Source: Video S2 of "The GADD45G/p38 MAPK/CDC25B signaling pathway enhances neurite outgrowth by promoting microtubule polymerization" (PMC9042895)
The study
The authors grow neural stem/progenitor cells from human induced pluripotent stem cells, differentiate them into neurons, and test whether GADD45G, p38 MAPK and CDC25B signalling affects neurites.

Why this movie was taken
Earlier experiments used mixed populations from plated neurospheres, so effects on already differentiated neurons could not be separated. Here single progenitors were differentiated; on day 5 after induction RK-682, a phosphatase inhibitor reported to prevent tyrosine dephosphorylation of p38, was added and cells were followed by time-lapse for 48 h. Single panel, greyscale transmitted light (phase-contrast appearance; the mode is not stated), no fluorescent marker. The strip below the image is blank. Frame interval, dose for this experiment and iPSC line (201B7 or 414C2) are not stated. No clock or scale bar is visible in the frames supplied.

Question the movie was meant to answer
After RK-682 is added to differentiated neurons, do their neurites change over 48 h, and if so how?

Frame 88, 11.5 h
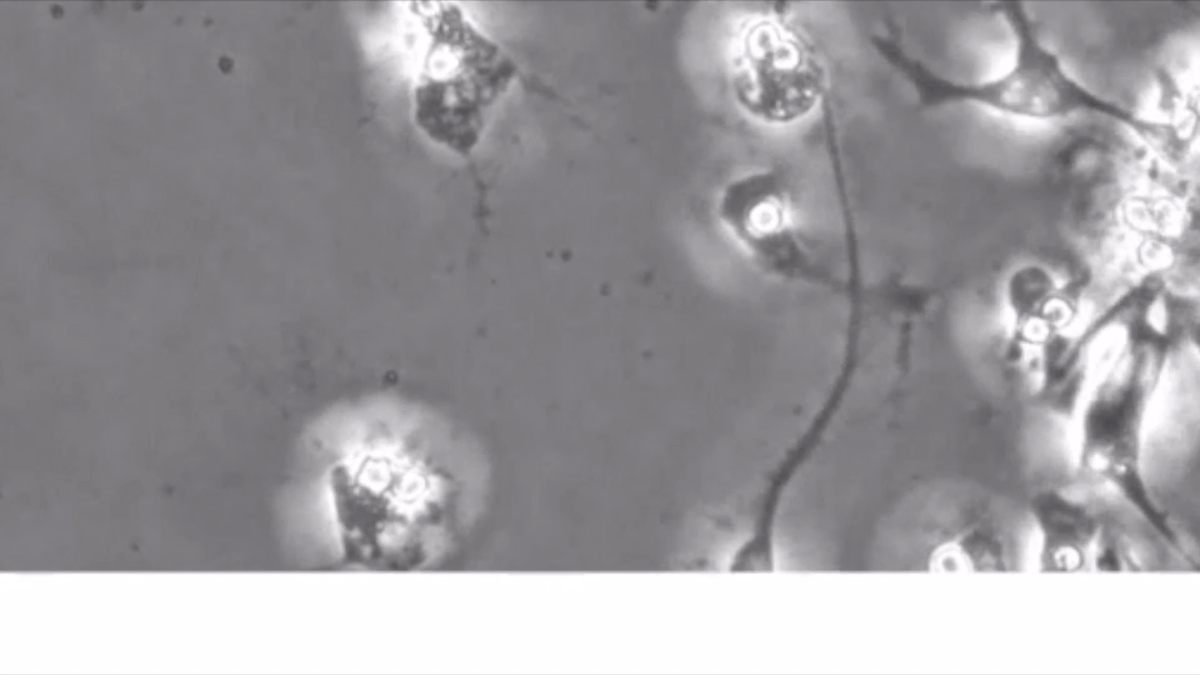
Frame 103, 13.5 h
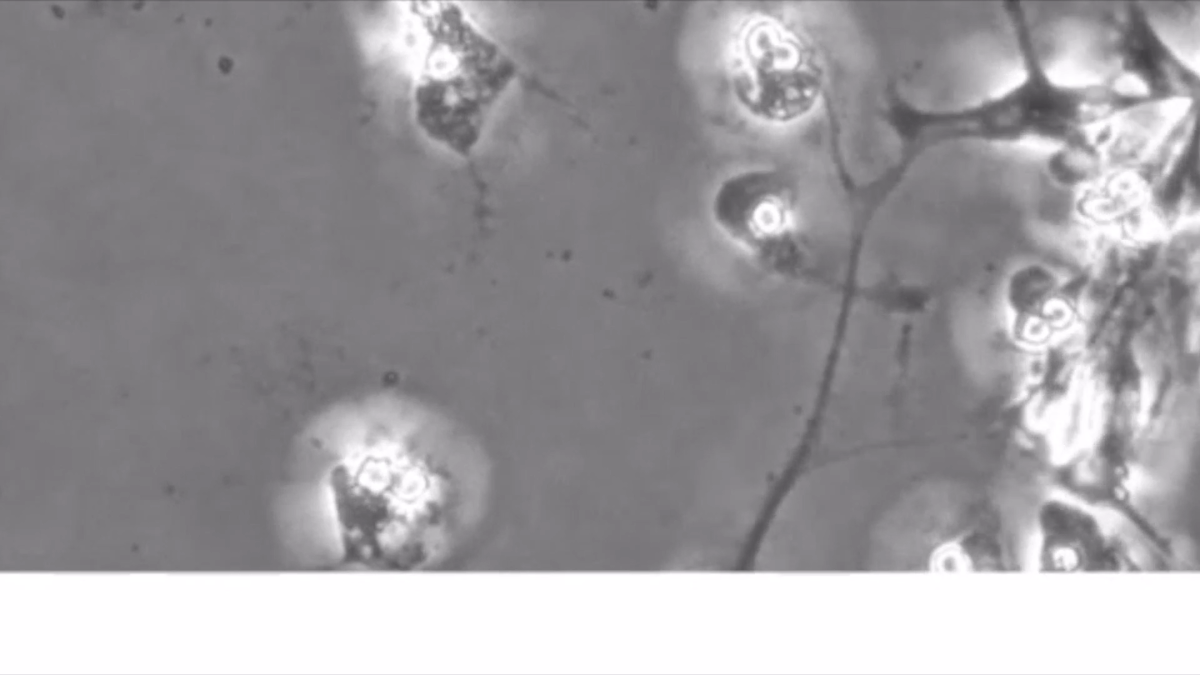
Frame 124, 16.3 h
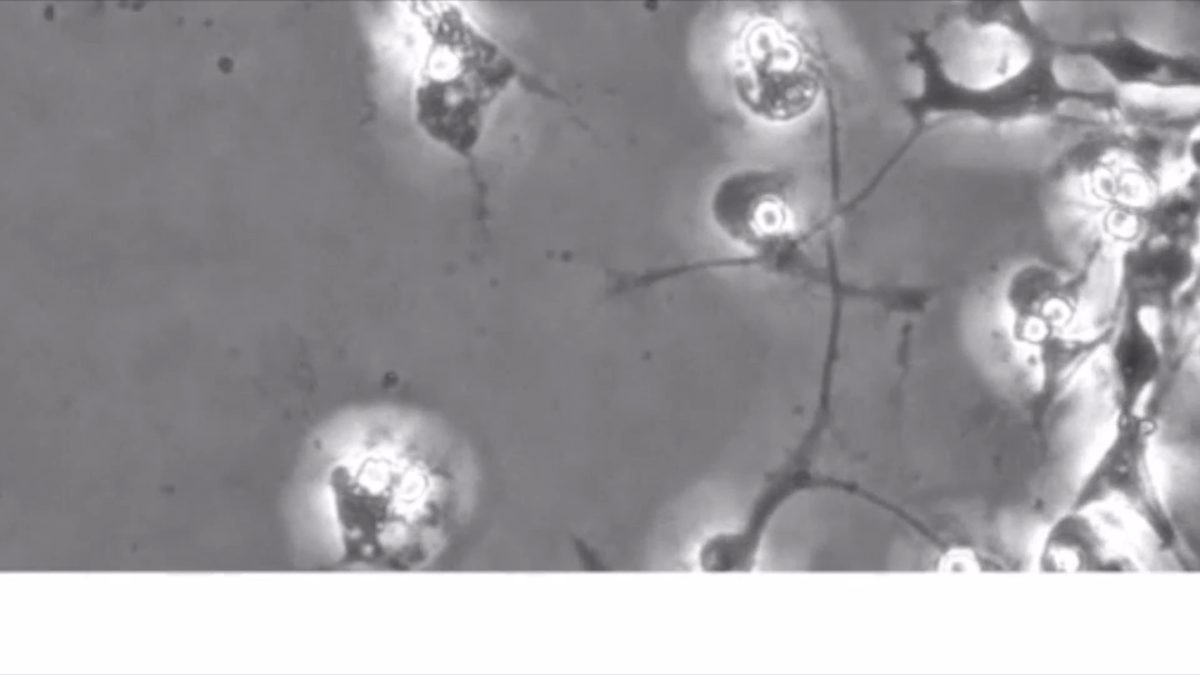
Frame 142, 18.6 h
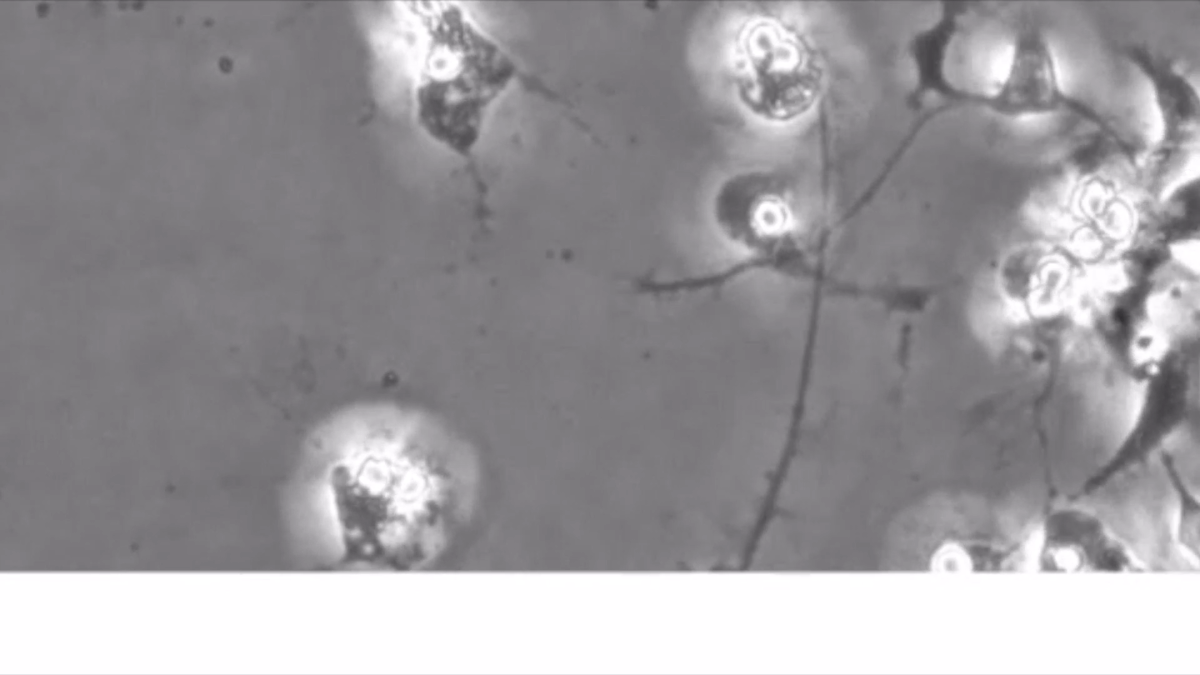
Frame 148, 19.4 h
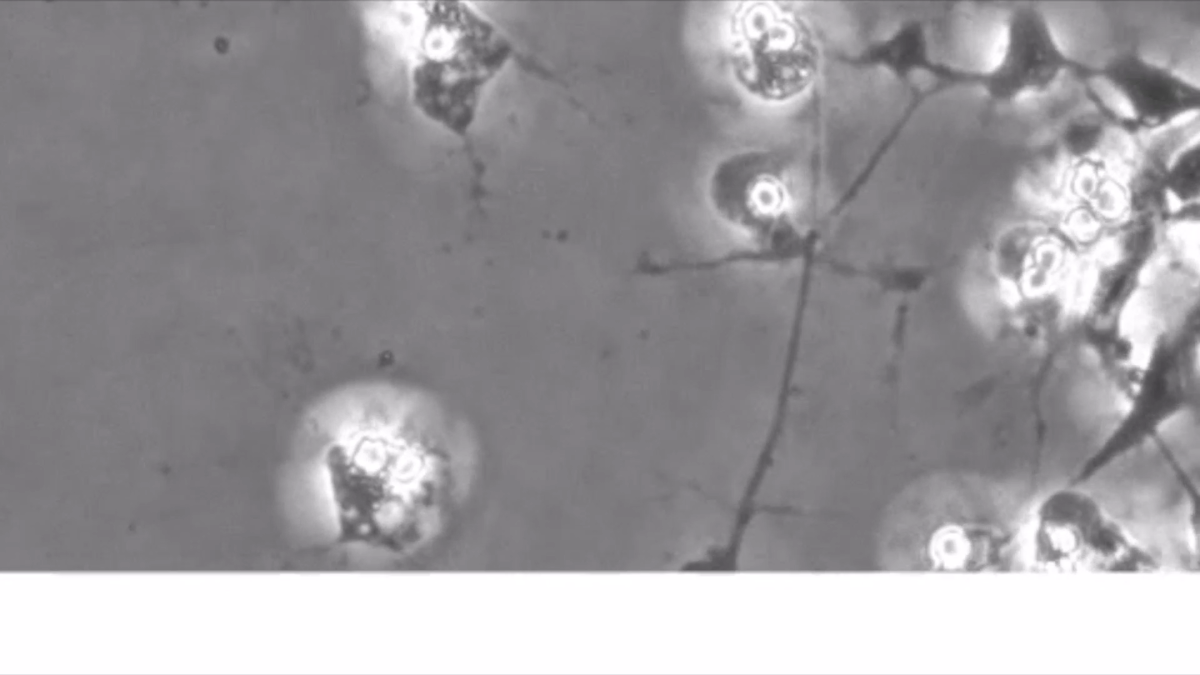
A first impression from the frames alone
A probably dead neuron's base becomes the lasting routing node of the living network. Seen: after the curved cell stops moving, the cluster-side process reaches its base at 15.5 h and the exploring neurite pivots there. The spindle-shaped cell's neurite crosses there until about 28 h. The process from the field edge meets it at 39.3-39.7 h, and the upper process joins by 42 h. At 48 h the cluster arm, upper process, field-edge process and outer shaft all converge there, though open substrate surrounds it. The long neurite slips off at 40.1 h and is back at 40.5 h. Inference: the remnant may offer a preferred but releasable adhesion site, or exposed or released attractive material. Chance geometry plus tension is the main alternative.

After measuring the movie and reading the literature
Living nerve fibre bends at an apparently dead cell
In one field of cultured human nerve cells, one growing fibre stayed bent for about nine hours at or beside the stump of a neighbour that had apparently died, but this single case cannot show that death, rather than any fixed or sticky object or a crossing live fibre, held it there.

What would settle this claim could not be done: removing the remnant, staining it, or counting crossings at many remnants and random points. What follows is one neurite at one remnant. My first submission also gave a 29 degree bend from angles I had typed by hand with errors; that figure is withdrawn and recomputed here.

A neuron in this RK-682 field rounds up at about 10 h and leaves a shrunken body with a stiff process ending in a dark foot that no longer moves. Death is inferred. A process from the upper-right cluster meets the remnant's base at 15-16 h and extends beyond it. From 16.4 to 25.9 h it is bent there by more than 15 degrees in 16 of 18 well-traced images, median 33 degrees, against about 11 degrees elsewhere on the same neurite; the free arm's sideways scatter shrinks from 20 px to about 7 px near the base.

Four results cut against a lasting routing node. The bend is gone by frames 200-212, 0 of 5 images, though the remnant remains. Afterwards a straight line between the neurite's ends passes within a median 3-6 px of the base, and neurite position is no steadier there than farther out. The spindle cell's neurite crossed this cell's process while it still looked alive (Fig 5C at 0 h), and it runs so close to the bend that only the four earliest images separate the two as the peg. The field-edge process is in clear contact in only about 11 of 24 late images, mostly with the long neurite, and the upper process often joins the cluster arm at a Y junction instead.

One later episode does favour a weak local hold. At 40.1 h the neurite lies on the remnant's foot, and in the next image it is back at the base; two images after the slip, a sideways pull leaves the base part in place. Each image is one 24 min sample.

Of three other degenerate cells, none shows a pivot, and no such crossing forms in the DMSO movie, which is sparser. The paper shows this field in Figure 5C and discusses only neurite length. Published axon-zippering work describes tensed shafts, Y junctions and deflection by an immovable obstacle. What remains new is only that the obstacle appears to be a neuron that died during filming. Contact adhesion plus tension is the economical reading; its mechanism, and any role of death, are untested.

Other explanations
1. Chance geometry plus tension, no local affinity (about 20%). For: no bend at 200-212; near-straight later; fibres leave the cluster through a narrow corridor. Against: the bend at 125-197 exceeds the neurite's own control bends in 17 of 18 images. No random-point null was possible.

2. The living spindle neurite, not the remnant, is the peg (about 10%). For: it crosses at about x 805-815, beside the vertex, from frame 149. Against: at 125-134 the vertex lies some 30-60 px to its left, on the base; the neurite still returned to the base at frame 308 after the spindle neurite had withdrawn.

3. Death-specific cue, exposed or released (about 7%). For: the tip also lingers at the bottom-left degenerate cell. Against: crossings here precede death; the tip repeatedly withdraws from or passes that second cell; no turn from a distance was shown; the DMSO neurite withdrew near a dying cell.

4. Artefact (about 3%). Tripled images, the stage jump and trace snapping affect timing and error, but the bend is visible by eye.

5. RK-682 effect: untestable, one treated movie and one sparse control.

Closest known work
Nearest opened: PMC5478281 (eLife 2017, passages only). Same: tensed axon shafts adhere, form mobile Y junctions, return after displacement, and one axon path is kept from straightening by an 'immovable obstacle'. Differs: mouse olfactory explants; the passages read do not identify the obstacle as a dead neuron. What is left as new is only that the obstacle here looks like a neuron that died during the recording, in one case.
PMC3904852 (opened; passages only): locust networks shaped by neurite tension against cell adhesion; nodes are living cells or clusters.
PMC4699001 (not opened): conference form of the zippering work.
PMC3765352 (not opened): hippocampal neurites and engineered obstacles.
Searches for dead cells, debris, apoptotic neurons or somata as neurite substrate returned no match; open titles and abstracts only.

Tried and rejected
Hand-typed bend angles in a check: withdrawn as wrong, replaced by a check. Lateral-variance map of the whole neurite: no clean minimum at the base, since the far-left arm is as steady (SD 3.2 px at x=645 against 7-8 px near the base), and the trace snaps to the remnant in several frames; it does not support an anchor after frame 209. Arm-intersection test with the short right window: failed in several of frames 170-194 and near-parallel later. Seven mistraced images were excluded by eye; results with them are also given. Random-point null: not run, no power with one remnant and about four processes. Full-stack differencing of the DMSO movie ran out of memory and was redone.

